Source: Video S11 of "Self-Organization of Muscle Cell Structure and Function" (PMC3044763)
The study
The authors grow ventricular heart muscle cells from 2-day-old neonatal rats on adhesive islands of set shapes (for example triangles, squares, circles) and compare the structure and contraction of the cells with a computer model of how the contractile machinery is organised.

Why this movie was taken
It is one of a set of recordings of single cells contracting on soft substrates, here a cell on a circular island. The island is fibronectin on a polyacrylamide gel (about 3 kPa), soft enough for the cell to change shape as it beats. Cells were used after about 72 h in culture, when most beat spontaneously. Single panel, transmitted light (DIC), no fluorescent marker; grey levels are optical relief, not a protein signal. The movie covers one full cycle of contraction and relaxation. The printed clock runs from 0 to 258 ms; the frame rate is probably 21.7 per second (the caption's cross-reference is unclear). Scale bar 10 µm.

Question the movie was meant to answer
How does the outline of a circular heart muscle cell change during one beat, and is the change the same in all directions?

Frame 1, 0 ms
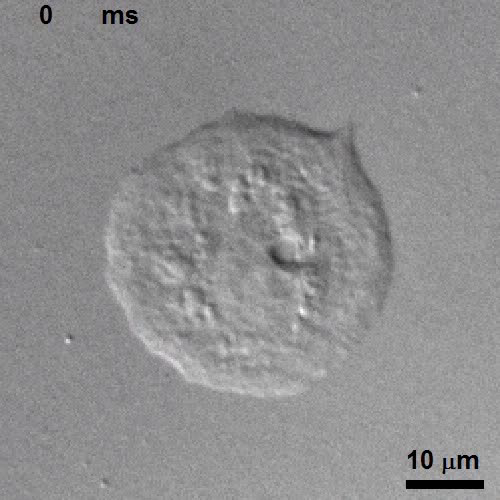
A single neonatal rat ventricular myocyte has spread to fill its fibronectin island, so the adhesive edge sets its outline, a near-circle about 37 µm across. Integrin adhesions, typically strongest at the rim of such islands, link its myofibrils to the soft gel. In a spontaneous beat, an action potential opens L-type calcium channels and calcium enters, with more released from the sarcoplasmic reticulum to a degree that varies in these immature cells. Calcium binds troponin, myosin pulls on actin and the sarcomeres shorten; calcium removal then lets the stretched gel and the cell's own elasticity restore its length. A circle offers no corners to orient the fibrils, so the test is whether the cell shortens equally all round or along one axis that its myofibrils chose for themselves.

The cell now looks relaxed or nearly so, since it is broadly spread with a mostly convex margin, though only later frames can confirm this. One pointed corner has concave edges on both sides, suggesting a firm local adhesion holding membrane under resting tension. Fine oblique streaks near the margin on the side clockwise from that corner may be myofibrils sharing a direction, but DIC relief exaggerates some orientations. The smoother central region is probably the nucleus, surrounded by granular organelles, likely including mitochondria.

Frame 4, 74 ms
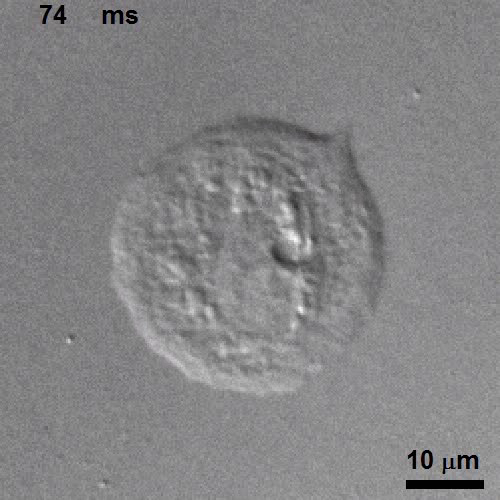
The myocyte is contracting, and its myofibrils have drawn the whole margin inward, supporting the earlier reading that 0 ms was close to rest. The rim stays within about 0.2 µm of its resting place up to 37 ms, so nearly all of the shortening falls between 37 and 74 ms. The quiet start is either true rest or the delay between the action potential and force, which the movie cannot separate. Calcium-activated myosin has presumably then shortened the sarcomeres enough to pull the rim adhesions and the soft gel inward.

The shortening is uneven. The flank clockwise of the pointed corner comes in by about 1 µm and the margin across the nucleus from it by about 0.8 µm, so the cell loses about 5% along that axis but only about 2% at right angles to it. The corner moves in by about 0.6 µm, the average for the rim, and keeps its point. This suggests a preferred myofibril axis, only loosely matched to the oblique streaks noted earlier, though uneven anchorage could also contribute.

On the flank of the probable nucleus that faces the corner, a groove between ridges deepens, running across the strongest axis rather than along it. Cytoplasm of nearly constant volume is probably thickening and buckling as the cell's footprint shrinks, although a small focus change could add contrast.

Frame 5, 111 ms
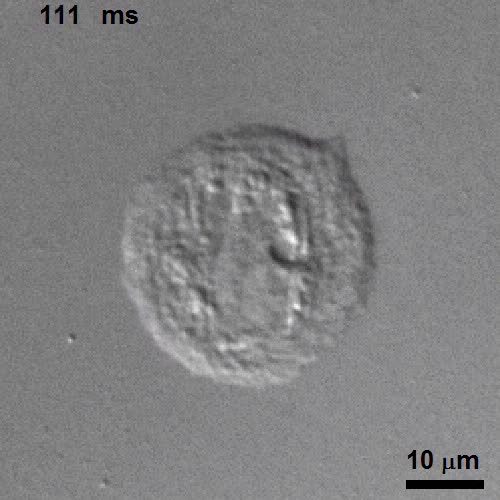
The myocyte is still shortening, and faster: its strongest axis, from the flank clockwise of the corner to the margin across the nucleus, loses about another 2.7 µm in 37 ms and is now roughly 12% shorter than at rest. Enough calcium is probably still on troponin for cycling myosin to overcome the rising pull of the stretched gel. The gel is visibly loaded, since a speck probably lying on it, some 7 µm outside the rim, has been drawn toward the cell by about 0.3 µm.

The contraction involves the whole rim. The margin opposite the corner, which had moved little, comes in by about 0.8 µm and the corner by about 1.1 µm, keeping a blunter point. The axis at right angles to the strongest loses about 1.6 µm and stands roughly 6% short. The cell therefore contracts in every direction but about twice as much along one axis, suggesting a spread of myofibril orientations around a preferred one rather than a strictly parallel set.

The probable nuclear region stays central but is not rigid: granules on its two sides converge by about 9-10% along the strongest axis, nearly as much as the rim. In adult heart cells, 11.4% sarcomere shortening compresses nuclear length by 6.6% (PMC11212868). The groove persists and new streaks appear on the opposite flank, probably cytoplasm folding as it is compressed.

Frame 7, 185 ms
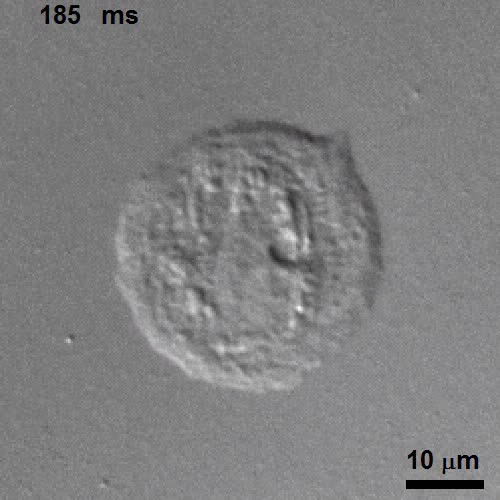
The myocyte has held its contraction and is now relaxing. The outline at 148 ms lies within about 0.1 µm of that at 111 ms, so the cell stays fully shortened for at least one 37 ms step, with attached cross-bridges presumably balancing the stretched gel. Between 148 and 185 ms it lengthens again. SERCA and sodium-calcium exchange are probably clearing calcium, though the reticulum has a smaller role in neonatal rodent ventricle than in the adult (PMC11432613). As cross-bridges detach, the gel, with the cell's own elastic elements such as titin, pulls the sarcomeres longer.

The strongest axis regains about 1.8 µm, roughly 40% of its loss, and remains some 7% short of rest; the axis at right angles regains about 1.1 µm and remains about 3% short. Re-lengthening is thus directional too. The corner moves back out by about 0.8 µm with its point intact, and the speck on the gel returns part of the way, so the adhesions appear to have held.

The granules beside the probable nucleus spread apart again, so this region recovers with the cell. The groove remains almost as deep as at full contraction, so its depth does not simply track the cell's width.

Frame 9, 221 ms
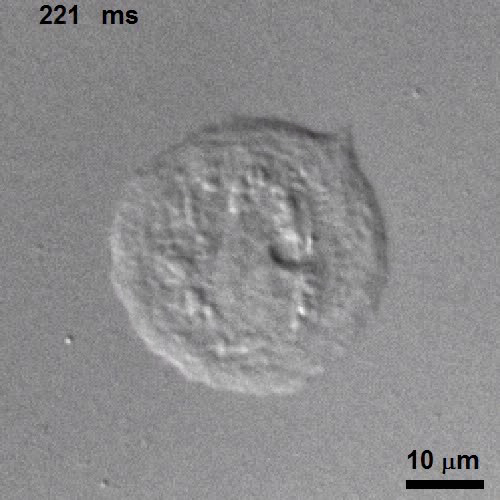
The myocyte keeps relaxing, and the recoil stays directional: its strongest axis regains about 1.5 µm, leaving it some 3-4% short of rest, while the axis at right angles regains about 0.7 µm and is within about 1-2% of rest. Fewer cross-bridges are probably attached as calcium falls, so the stretched gel and the cell's own elasticity now pull the rim outward against less active force. The twofold difference resembles that of the contraction, as expected if the direction that was compressed most also stores the most elastic energy. Differences in how long the fibrils stay active could contribute too.

The corner moves out by about 0.5 µm and sharpens, with concave edges on both sides again. Its adhesion therefore probably rides outward on the rebounding gel, with resting tension drawing the edges between anchor points.

Beside the probable nucleus, the long ridges and groove fade as the cytoplasm spreads and thins, while the curved fold persists. The ridges thus seem largely contraction buckles, and the fold the more permanent structure.

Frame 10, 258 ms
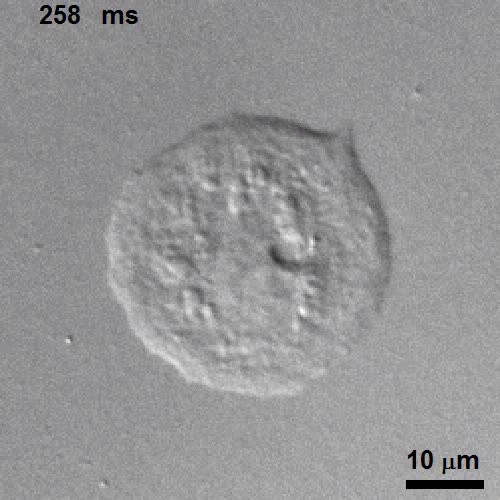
The myocyte has almost completed relaxation: its strongest axis, from the flank clockwise of the corner to the margin across the nucleus, regains about another 0.9 µm, leaving it within roughly 1% of its resting width. Little active force probably remains as calcium is cleared, and the gel has returned most of its stored elastic energy. The recoil is slowing, since the rim moved out by about 0.7 µm on average between 148 and 185 ms, 0.5 µm by 221 ms and 0.3 µm in this last step. That fits an elastic return nearing its resting length.

The axis at right angles gains only about 0.3 µm because it had little left to recover. Over the beat, this circular cell therefore shortens all round but about twice as much along one axis, consistent with mixed myofibril orientations around a preferred one, though uneven anchorage remains possible.

The corner returns outward with its concave edges, so its adhesion apparently survived the beat. The groove beside the probable nucleus flattens to about its resting depth while the curved fold persists, supporting the distinction between contraction buckle and standing structure.

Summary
This neonatal rat ventricular myocyte, whose near-circular outline is set by its fibronectin island, completes one contraction and almost all of its relaxation within 258 ms on the printed clock. As is known from other work, calcium activates myosin, the sarcomeres shorten, and rim adhesions pass the pull to the gel. When calcium is cleared, the stretched gel and the cell's own elasticity re-lengthen it. Neither calcium nor sarcomeres are labelled here, so those steps are inferred.

The cell is broadly spread at 0 ms, about 37 µm across, and has barely moved by 37 ms. Along its strongest axis it is about 5% shorter at 74 ms and 12% shorter at 111 ms, holds there to 148 ms, and is then about 7% short at 185 ms, 3-4% at 221 ms and 1% at 258 ms. The outward recoil slows in the last step. The corner keeps its point. The probable nuclear region stays central, but granules on its two sides converge by 9-10%.

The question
The outline shrinks all round and then re-expands, but not equally. At 111-148 ms the strongest axis, from the flank clockwise of the corner to the margin across the nucleus, is shortened by about 12% and the axis at right angles by about 6%. The bias is about twofold, although the cell still looks nearly round.

The movie answers the shape question clearly, through 0, 74, 111, 148 and 185 ms, with 221 and 258 ms showing recovery. A companion bead map (Video S12), of what appears from its outline to be the same cell, shows the gel pulled inward all round and most at opposite edges on nearly the same axis. It only partly explains the bias: mixed myofibril orientations around a preferred axis fit, but uneven anchorage also fits. One cell and one beat cannot show whether this is typical.

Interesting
1. The cell holds a pointed corner with concave edges that blunts during contraction and sharpens again by 221–258 ms. It moves inward by about 1.7 µm, close to the rim average of 1.6 µm, so it does not resist the pull more than its neighbours do. An adhesion there probably rides on the gel. I am confident of the movement, less so of the cause. Paxillin imaging on bead-loaded gels would test it.

2. The cytoplasm beside the probable nucleus forms a groove across the strongest axis by 74 ms, still deep at 185 ms and back to its resting depth by 258 ms, while a curved fold persists. The neighbouring nuclear region narrows almost as much as the cell, so buckling against a rigid nucleus is unlikely; folding of compressed cytoplasm fits better. I am fairly sure the groove is reversible, though focus shifts could contribute. Fast confocal imaging with nuclear and membrane dyes, or lamin A/C knockdown, would test it.

3. The directional bias is about 2.5-fold early (74 ms), under twofold at full contraction, and about 2.5-fold again at 221 ms. Fibrils along the preferred axis may pull first and let go last, or stiffness may differ with direction. This is tentative because the early and late changes are small and the time base is uncertain. Faster imaging with labelled sarcomeres and calcium would separate the two.

